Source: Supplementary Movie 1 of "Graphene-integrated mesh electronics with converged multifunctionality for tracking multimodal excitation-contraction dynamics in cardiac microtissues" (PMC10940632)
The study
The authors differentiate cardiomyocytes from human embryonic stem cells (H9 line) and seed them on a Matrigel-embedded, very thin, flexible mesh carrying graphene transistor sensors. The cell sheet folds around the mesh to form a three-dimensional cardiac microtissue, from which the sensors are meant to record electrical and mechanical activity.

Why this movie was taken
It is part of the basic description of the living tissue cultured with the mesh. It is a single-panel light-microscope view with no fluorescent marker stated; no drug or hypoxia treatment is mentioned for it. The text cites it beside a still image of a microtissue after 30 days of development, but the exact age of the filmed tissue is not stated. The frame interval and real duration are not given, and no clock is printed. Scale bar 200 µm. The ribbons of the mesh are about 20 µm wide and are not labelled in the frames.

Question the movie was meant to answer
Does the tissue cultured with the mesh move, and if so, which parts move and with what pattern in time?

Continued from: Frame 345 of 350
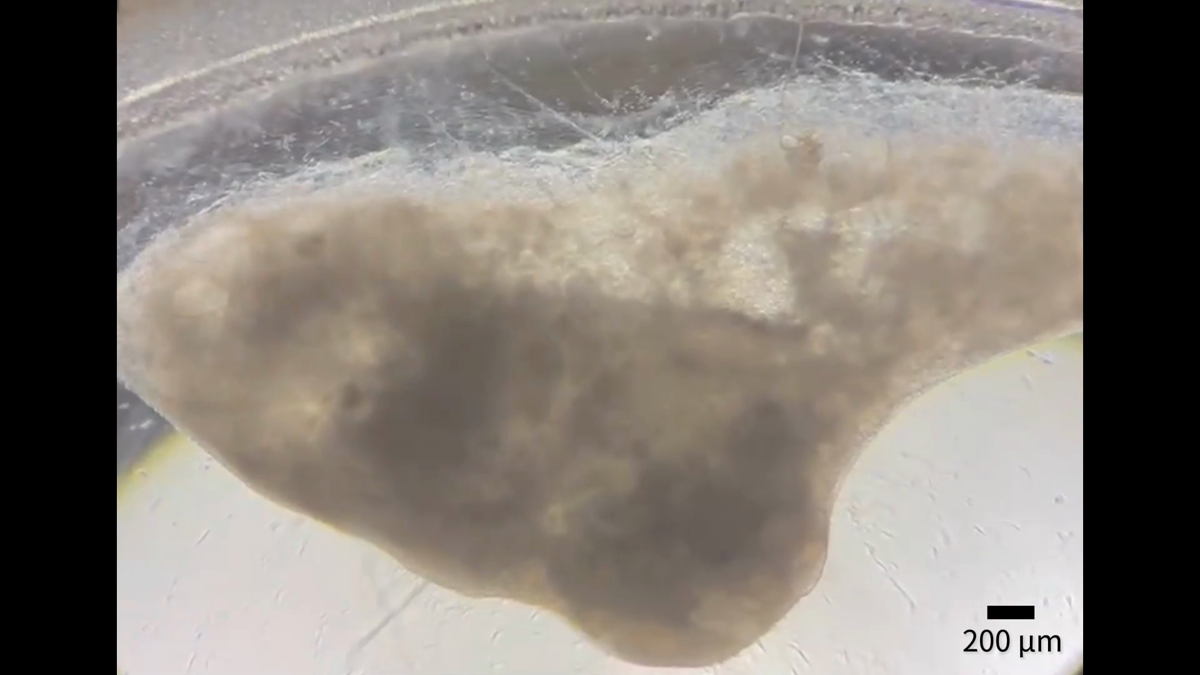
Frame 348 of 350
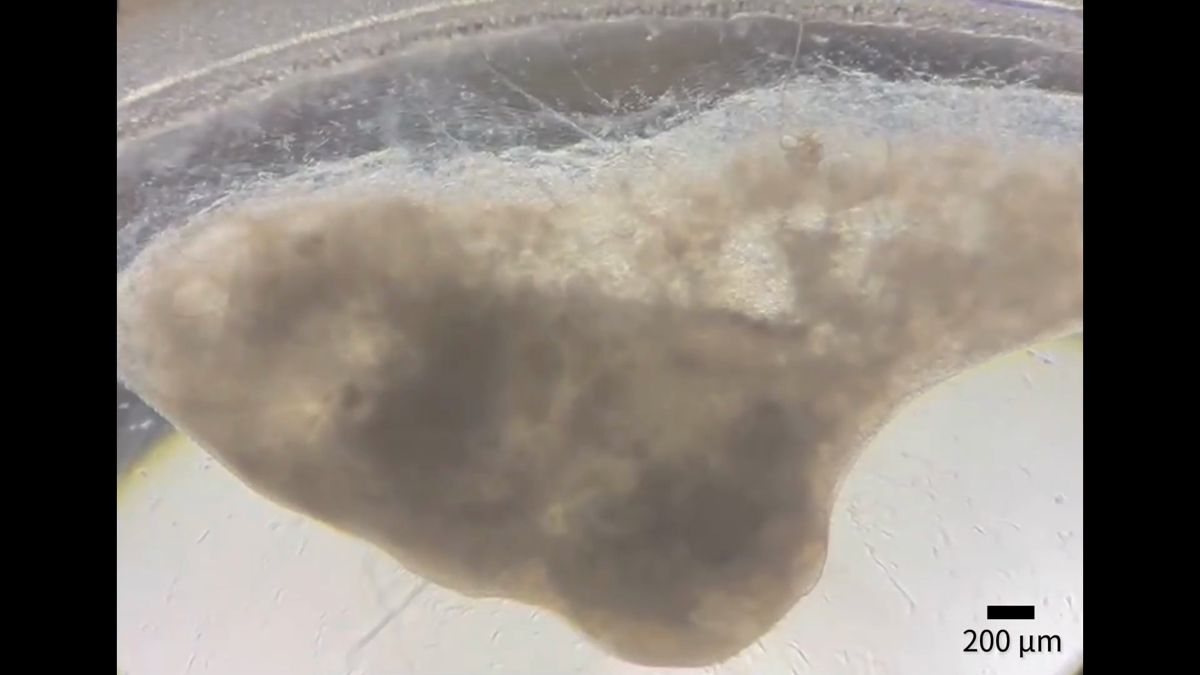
The cardiac tissue is at rest in these last consecutive frames. The lobe's tip, its notch and the concave margin do not move, and neither do the arm, the tapered end's dark spots or the knot beside the fringe. This is about 13–16 frames after the last peak, roughly halfway through a 26–30-frame cycle, so a pause is what a regular pacemaker would predict. Calcium in the muscle is probably low, with few cross-bridges attached, while pacemaker-like cells drift back toward threshold, though nothing here reports voltage or calcium.

The next beat would be due to peak around frames 358–363, after the movie ends, so this quiet stretch agrees with the rhythm but cannot test it. The light edge is also steady.

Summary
The tissue is a continuous mass of stem-cell-derived cardiomyocytes that beats regularly. Such cells normally beat when pacemaker-like depolarisation admits calcium, which drives actin–myosin shortening; the movie reports only movement. It opens during the relaxation of one beat and then shows twelve whole beats, peaking near frames 28, 58, 83, 110, 139, 167, 195, 222, 252, 280, 307 and 332, with rest in between and at the end. Onsets are 26–30 frames apart, 27.7 on average with a standard deviation of about 1.4, and no beat is skipped. Each beat lasts about nine or ten frames, with shortening in three to four and relaxation in five or six.

Slow shifts of the whole view, several tens of micrometres over the movie, are shared by dish scratches and are drift. Some smaller shifts of the tapered end and wall side, as at frames 264–277 and 334–345, are shared by the nearby dish and are also optical.

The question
Yes, the tissue moves, and most of it moves together. Measured against dish scratches, the lobe's side facing the concave margin moves 30–50 µm per beat, the inside of the lobe about 20 µm, the free margin between lobe and tapered end about 19 µm, the arm about 14 µm, and the middle and the tapered end's margin about 10 µm. The tapered end's interior, the knot and the fringe move only about 4–7 µm. The directions converge on the middle of the tissue, and the regions start within about half a frame of each other. The dish shows no comparable movement, and the same comparison made during rest finds almost none. The pattern is therefore a regular, nearly synchronous contraction of the visible tissue. Movement alone cannot say which parts pull and which are dragged. Without a frame interval there is no rate in seconds, and because mesh ribbons could not be identified, motion of the mesh itself remains untested.

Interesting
First, the lobe moves most and the fringe side least. The fringe may anchor that side while the lobe is free, or the lobe may hold more or better-aligned cardiomyocytes. Confidence in the difference is high, in its cause low. Displacement mapping before and after freeing the fringe, followed by troponin staining, would separate these.

Second, the regular spacing and near-synchronous onset suggest one dominant pacemaker region driving well-coupled muscle. Confidence in the rhythm is high, in a single pacemaker moderate. Published conduction in three-dimensional human stem-cell-derived cardiac tissue is about 14–25 cm/s or faster (PMC8086556), so a wave would cross 4 mm in roughly 15–30 ms and its origin could hide within a frame. The arm seems to lead and the tapered end's margin to trail by a fraction of a frame, but passive drag could do this. Fast voltage imaging or the mesh sensors could locate the origin, and blocking pacemaker currents or gap junctions would test the mechanism.

Third, the light edge beneath the tapered end retreats and returns, most strongly at frames 51–57 and 309–324. The first retreat began before a beat and the second during relaxation, and over twelve beats it shows no consistent timing. It is therefore probably a change of lighting, camera or medium unrelated to contraction. Filming with contraction blocked by blebbistatin, on an isolated stage, would confirm this.

